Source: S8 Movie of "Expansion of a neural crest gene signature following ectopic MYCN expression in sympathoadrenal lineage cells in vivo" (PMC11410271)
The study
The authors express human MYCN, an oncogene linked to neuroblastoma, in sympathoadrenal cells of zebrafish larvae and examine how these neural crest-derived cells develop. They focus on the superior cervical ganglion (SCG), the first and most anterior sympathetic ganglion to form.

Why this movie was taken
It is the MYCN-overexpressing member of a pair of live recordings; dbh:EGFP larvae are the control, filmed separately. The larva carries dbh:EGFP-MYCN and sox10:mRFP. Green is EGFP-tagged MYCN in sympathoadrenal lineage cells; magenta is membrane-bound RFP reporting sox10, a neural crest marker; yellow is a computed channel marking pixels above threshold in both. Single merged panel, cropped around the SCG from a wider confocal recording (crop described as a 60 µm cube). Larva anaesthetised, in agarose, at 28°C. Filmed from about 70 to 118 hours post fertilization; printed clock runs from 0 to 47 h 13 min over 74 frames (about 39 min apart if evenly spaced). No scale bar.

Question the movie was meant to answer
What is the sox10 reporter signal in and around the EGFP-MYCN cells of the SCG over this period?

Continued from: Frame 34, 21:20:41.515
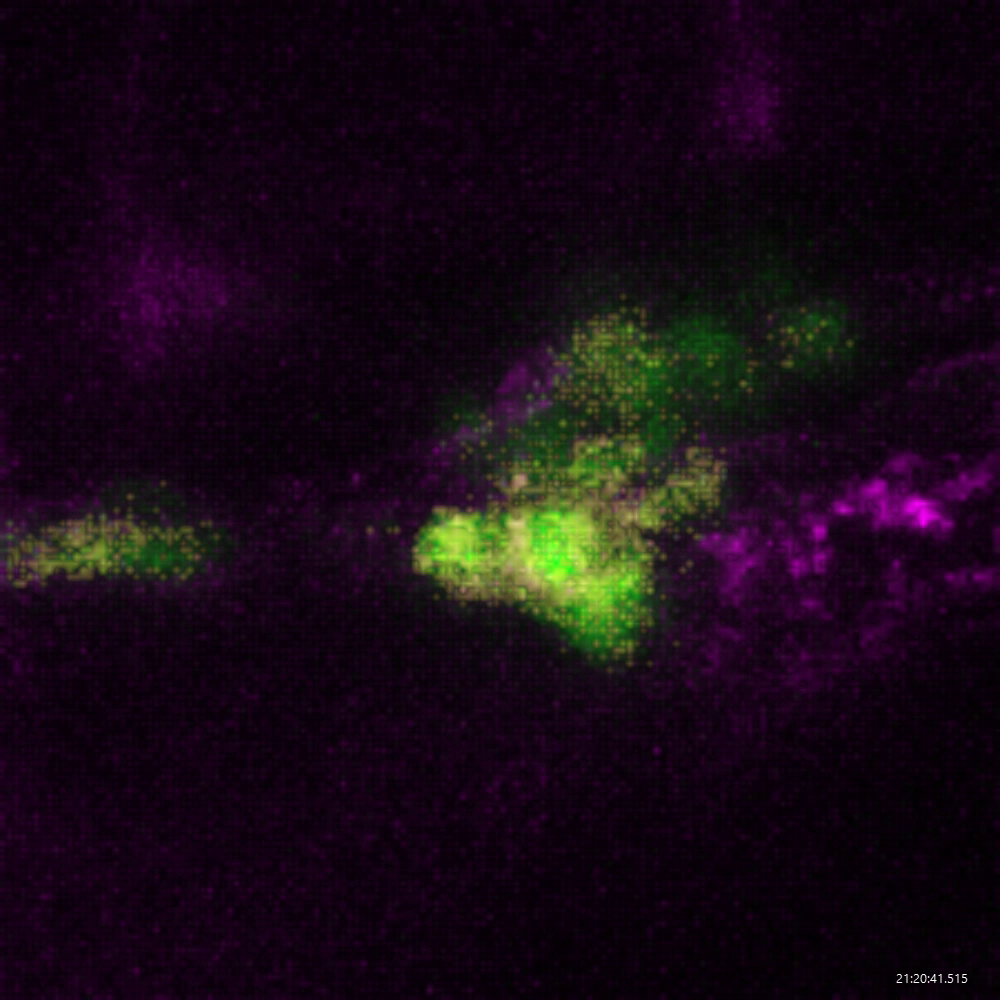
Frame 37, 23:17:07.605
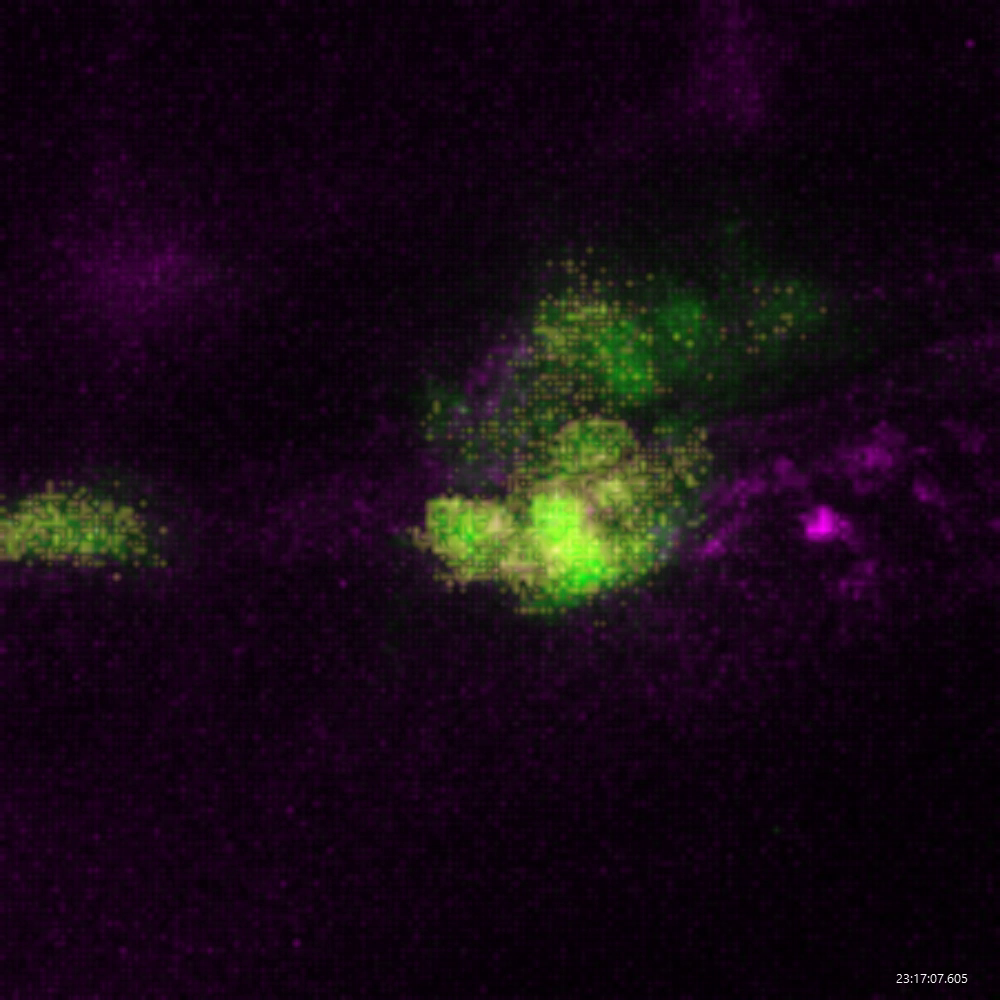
The ganglion's core packs into a rounder mass as the EGFP-MYCN-rich cell that swung under its neighbour keeps drawing in. Its outer end shortens stepwise until only a bright lower edge remains, settling the bent cluster into a smooth-sided core. Cell adhesion and cortical tension probably drive this, though tilt could contribute; no division is visible. Overlap pixels now cover much of that cell, as in its neighbours, but because it is pressed into the mass their membranes may supply the mRFP. The rest of the core stays double-positive, with overlap covering about half of the ganglion's EGFP area.

In the smaller lobe, a round, cell-sized domain gains a sharp double-positive rim, consistent with mRFP-bearing membrane. A cleft reopens between it and part of the branch-side patch, so that contact remains labile. The isolated group's inner end lies farther from the core, weakening any link.

The mRFP granules beside the core rearrange between frames, and one diffuse patch briefly abuts it. In the wider recording these belong to the wall of the granule-lined tube, probably kidney, which touches the ganglion. Where they meet, tube signal can add false overlap at the ganglion's border.

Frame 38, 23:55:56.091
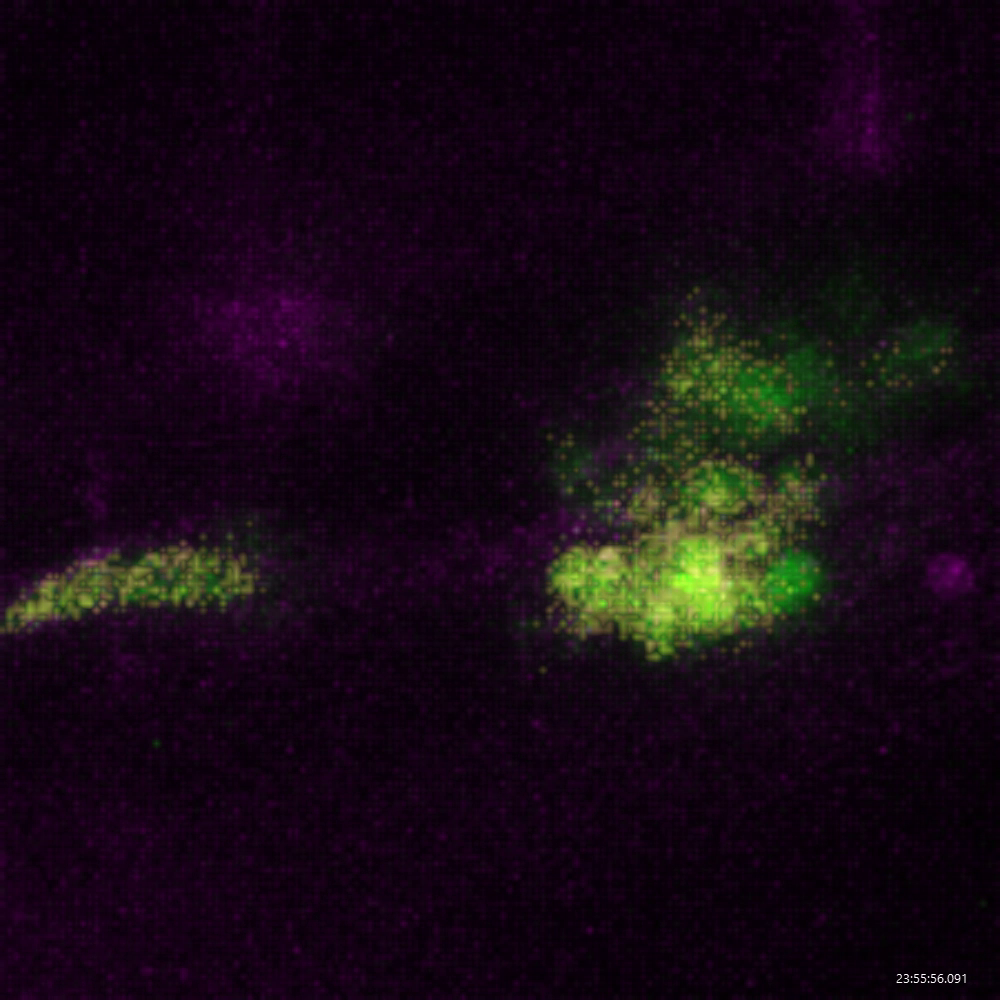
An EGFP-MYCN-rich domain pushes out from the ganglion's core toward the kidney-side tissue. With the large drift of the field allowed for, this rounded domain lies where the core previously had only a faint margin, while the core loses the bright lower edge of the repositioned cell in the same 39 minutes. The simplest reading is that this cell has shifted outward again, although a different cell could have squeezed out. The wider recording shows the same change in its full depth projection, so refocusing alone is an unlikely explanation; no division is visible.

The domain carries less than half the mRFP of similarly EGFP-rich parts of the ganglion and little overlap. It again suggests that a cell clear of the mass has little sox10 reporter of its own, though an interior with little membrane would look similar.

The mRFP granules nearly vanish from the cropped view, but in the wider recording the granule-lined tube still lies against the ganglion. Their loss is neither sox10 shutdown nor tissue change. The round domain with the double-positive rim persists, which supports a single mRFP-bordered cell. The main mass keeps both reporters. More of the isolated group lies within the crop, with no link to the core.

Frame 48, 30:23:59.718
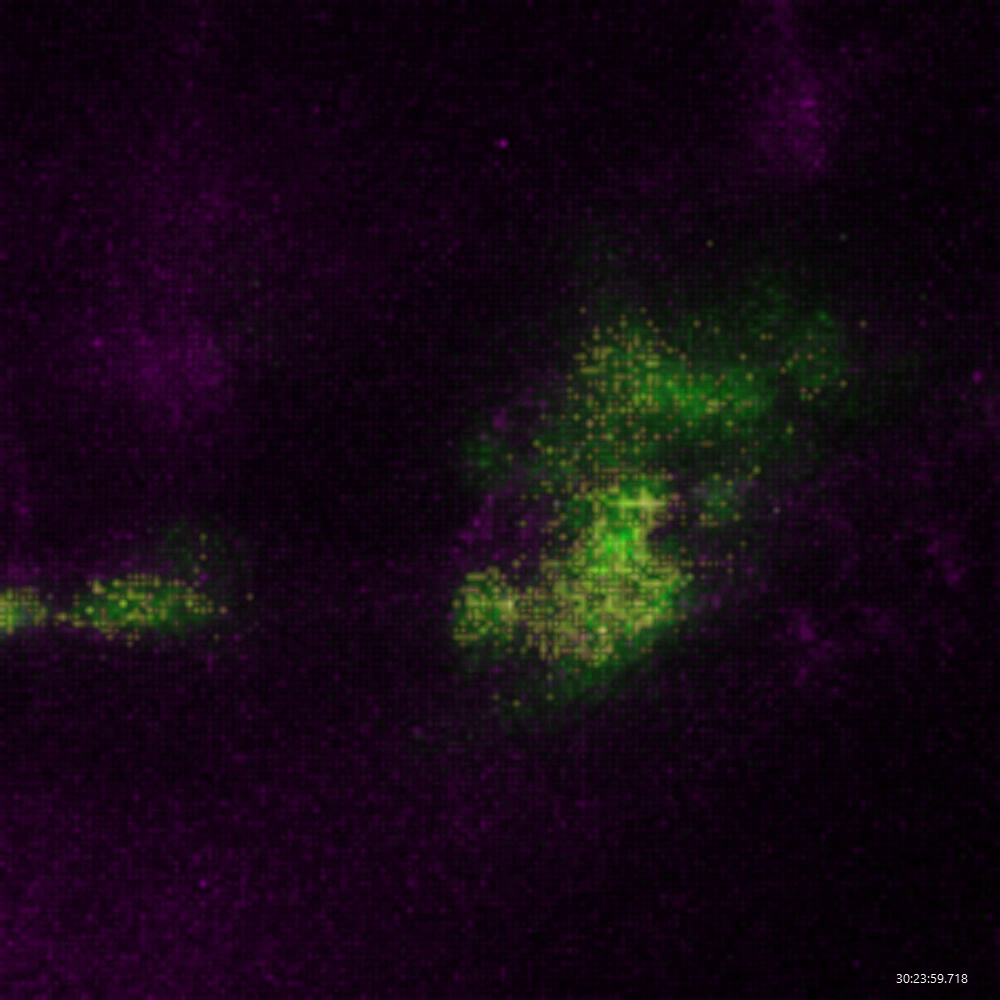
The EGFP-MYCN-rich cell at the ganglion's edge joins the core rather than leaving. Its rounded profile broadens against its neighbour over about two hours, then by 27:10 becomes continuous with the mass as overlap pixels spread across it. A smooth change over several frames favours a real cell packing in by adhesion. Because overlap returns only on contact, neighbouring membranes may supply it.

The core meanwhile loses its compact outline. Its central rich domain shifts toward the smaller lobe, and the round domain with the double-positive rim flattens and narrows, leaving a bent column with a cleft beside it. A faint, round, cell-sized EGFP patch becomes separate across that cleft. No division is visible. The isolated group constricts into two parts by 27:10, perhaps two cells separating.

Overlap falls from about half to under a third of the EGFP-positive area, although that area shrinks by less than a tenth. It also falls among pixels of equal EGFP, so dimmer EGFP does not explain it: mRFP over the ganglion itself weakens. Nerves nearer the spinal cord hold their mRFP in the wider recording, which argues against general bleaching. Declining sox10 reporter or loss of overlying glial membrane would fit, but growing depth of the ganglion remains possible.

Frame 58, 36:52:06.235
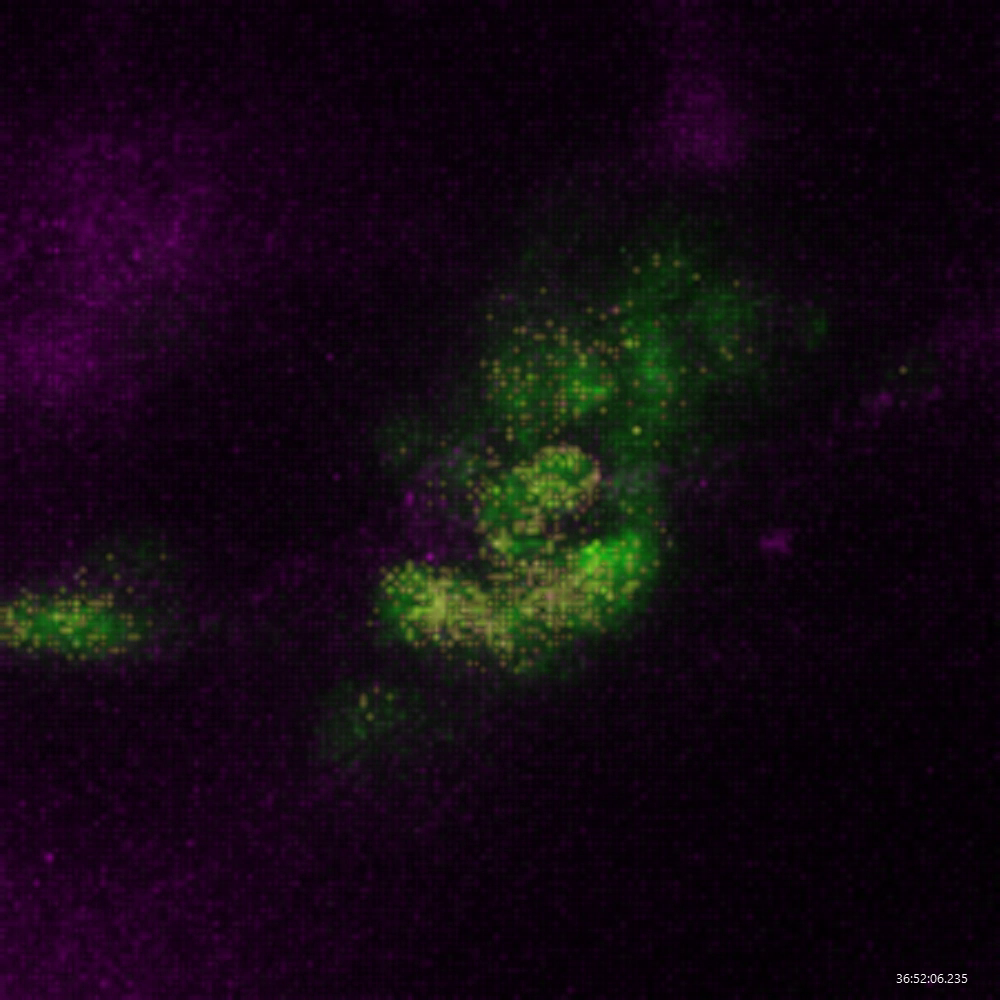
The ganglion's core rearranges from a bent column into a curved layer of cells with a separate rounded domain nestled in its hollow. The domain acquires a crisp, mRFP-tinted outline, supporting a membrane-bordered cell or small cell group. The EGFP-MYCN-rich domain first sits between it and the layer. By 34:55 the rich signal lies on the layer's outer shoulder, where it stays. A cell probably squeezed past its neighbours, but one domain could have dimmed as another brightened. The lobe nearest the nerve cord merges with the layer. No division is visible.

The soft fringe along the core's outer edge gradually separates into a faint, cell-sized EGFP patch beyond the core. It may be a cell leaving the ganglion margin, although a neighbouring cell entering view remains possible.

Double-positive signal is now a minority. Overlap ends at under a quarter of the EGFP-positive area and under half of its brighter parts, with the core speckled and the smaller lobe sparser still. EGFP area is as large as before, and mRFP in trunk nerves of the wider recording holds steady, so the ganglion's sox10 reporter has weakened relative to EGFP-MYCN. Greater depth could still exaggerate this, so it is not proof of sox10 shutdown.

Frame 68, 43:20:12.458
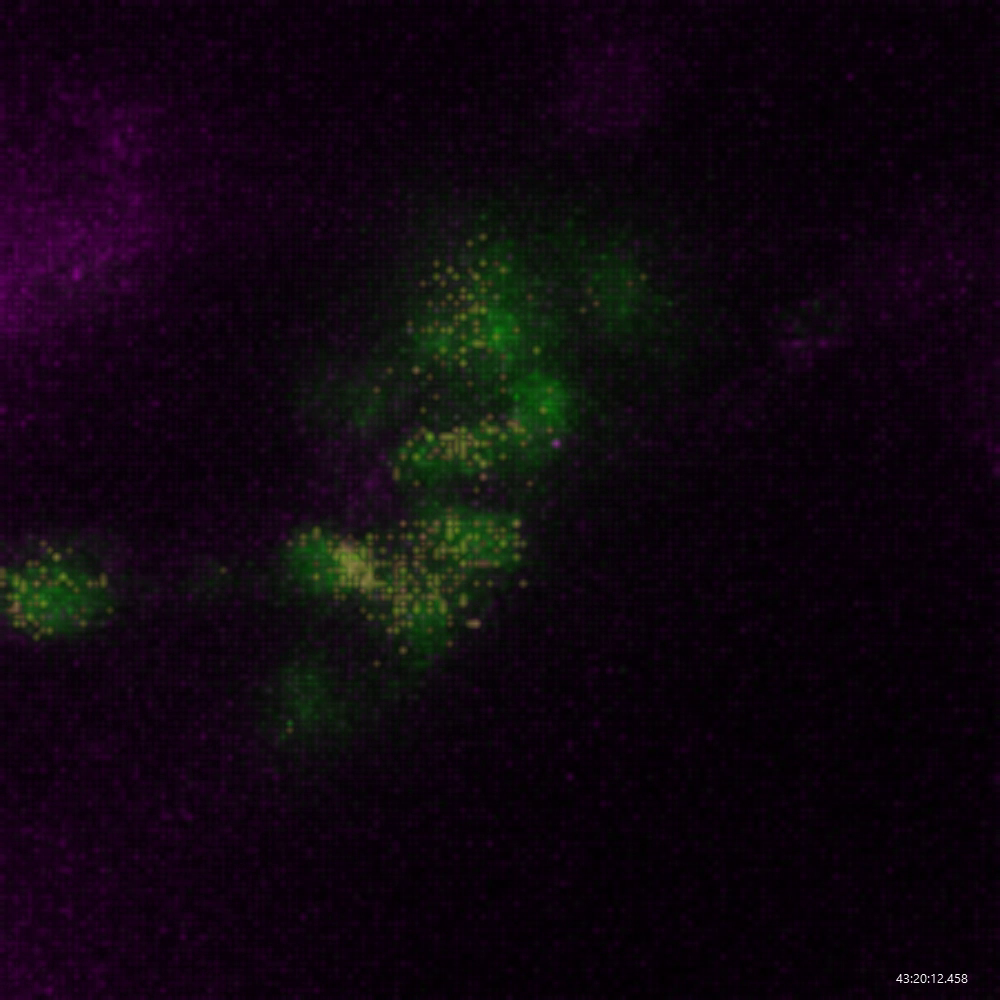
An EGFP-MYCN-rich cell probably detaches from the core's curved layer and slides along the ganglion's outer margin. On the layer's shoulder it rounds up by 38:48 and stands apart at 40:06. It then thins into a streak and dims into a faint marginal band, and by 43:20 a rounded EGFP domain lies about one cell width closer to the smaller lobe. Rounding, stretching and rounding again fits crawling over neighbours, but the dim phase means another cell could have come into view. While bright and isolated, it carries half the mRFP of the rest of the ganglion or less, and under a tenth of it scores as overlap against about a fifth elsewhere. This revives the case for low sox10 reporter in this cell, though not proof of loss.

The nestled domain flattens into a double-positive band, and a gap opens between it and the layer, which breaks into lobes. No division is visible. The faint patch beyond the core stays put, so it is not dispersing.

Overlap shrinks about threefold while the EGFP-positive area falls by a third, leaving only speckles, mostly in the core. Nerves and another EGFP-positive cell outside the ganglion begin to dim too, so part of this decline is probably optical or bleaching and cannot be read as sox10 shutdown.

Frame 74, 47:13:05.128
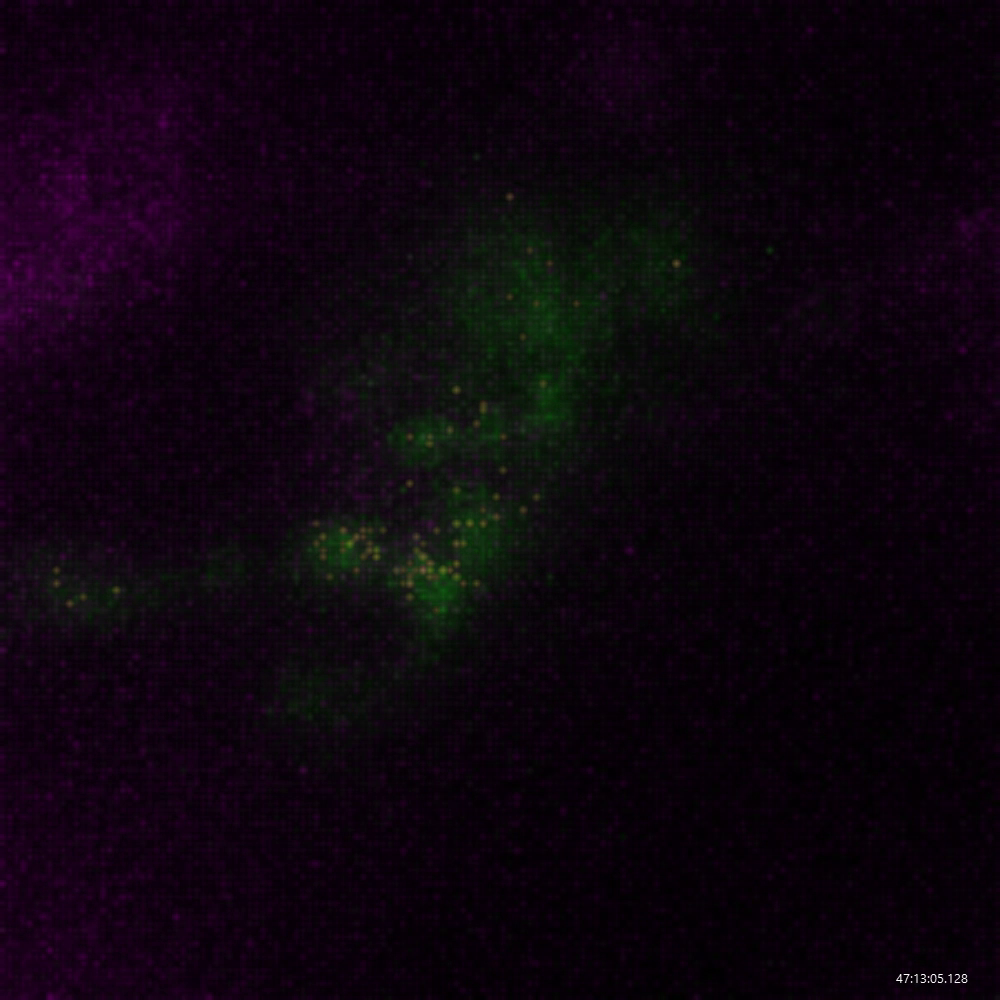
The ganglion's cells largely stop changing places, while their reporter signals fade. The lobes, the band nestled between them and the faint patch beyond the core all stay recognisable. The EGFP-MYCN-rich cell on the outer margin holds its position, so its slide has paused. It dims and rebrightens in place within about 80 minutes, so its earlier dim phase need not mean a different cell. The isolated group dims and spreads, and a faint EGFP trail again points toward the core, possibly a process or stretched cell.

Overlap almost vanishes, persisting as scattered pixels at the nerve-cord end. EGFP blurs and dims with it. In the wider recording, trunk nerves lose mRFP and an EGFP-positive cell well behind the ganglion also dims, so optical loss or bleaching probably explains much of this last fade; falling MYCN is not needed. I see no cell fragmentation to suggest death.

The movie therefore shows sox10 reporter over most EGFP-MYCN cells during the first day, then a progressive loss of overlap that began well before EGFP faded. It cannot separate continued sox10 transcription from stable mRFP or neighbouring membrane, and attributing early persistence to MYCN needs a matched control.

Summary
Neural crest cells build the superior cervical ganglion. Normally they lose sox10 as they become noradrenergic, while glia keep it. Here dbh-driven EGFP-MYCN marks cells already in that lineage.

At 0:00 (about 70 hpf) the ganglion is an elongated, strongly EGFP-MYCN-positive, largely double-positive cluster, beside sox10:mRFP-positive cords that are probably glia-lined nerves. From about 2 h its lobes separate, and they rejoin by 6:28. Between 9 and 13 h the main lobe compacts, and fainter EGFP-positive cells probably join along a sox10-positive branch. At 14–18 h an EGFP-rich cell at the outer edge extends, then pulls back. The core is compact at 23:17, then opens into a bent column and a curved layer by 36:52. Around 39–43 h a marginal cell probably detaches and slides along the ganglion.

Overlap declines progressively from the first day onward, while the EGFP-positive area holds until about 37 h; both then fade. Tissue drift and the edges of the cropped volume make some movements provisional.

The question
The movie answers partly. Overlap covers about 90% of the EGFP-positive area at 0:00, 70% at 11:38, 50% at 23:17, 30% near 31 h and 22% at 36:52, and almost none at 47:13. It also falls among moderately bright pixels of equal EGFP. Trunk nerves in the wider recording hold their mRFP between about 15 and 33 h, so general bleaching does not explain the middle of this decline, although the ganglion's depth might. After about 37 h, nerves and a distant EGFP-positive cell dim too, so the last fade is probably largely optical or bleaching.

Early persistence does not mean every EGFP-MYCN cell carries sox10 reporter. EGFP-rich cells that stand clear of the mass (15–16, 24 and 39–40 h) show about half the mRFP of the rest or less, and the first regains overlap within 39 minutes of returning. Membranes of neighbours or an enclosing glial sheath probably contribute. Around the ganglion, mRFP marks cords and a spindle-like cell, probably including glia or precursors. The bright granules beneath it line a tube that is probably kidney tubule, not crest.

In the companion control, only about 6% of the EGFP area scores double-positive at the start and almost none after 31 h. This fits longer reporter retention with MYCN, but mRFP is much dimmer throughout that control crop, nerves included, so reporter or display differences could contribute. One larva per condition and stable membrane RFP leave active sox10 transcription unproven.

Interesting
1. Faint EGFP-positive cells approach a sox10-positive branch and apparently merge with the ganglion (9–13 h). Glia or precursors may guide late recruitment. Confidence is low to moderate, because cells overlapping in depth could mimic entry. Photoconverting single cells and tracking them in full volumes, with and without glial ablation, would test it.

2. An EGFP-rich cell extends a process, shifts its body outward, then returns (14–18 h); another seems to slide along the margin later (39–43 h). Both look poor in sox10 reporter when exposed. MYCN cells may explore while adhesion holds them, and those inside the mass may owe some overlap to a glial envelope. Confidence is moderate for the first movement and low for the second. Mosaic membrane labelling with cadherin perturbation, and sox10 in situ or a short-lived sox10 reporter in single cells, compared with controls, would test it.

3. I saw no division and no obvious enlargement of the ganglion despite MYCN. Early MYCN may alter cell state before it expands cell number. Confidence is low, since 39-minute intervals and overlapping cells could hide mitoses. Nuclear labelling, faster volumetric imaging, EdU and phospho-histone H3 counts against controls would test it.

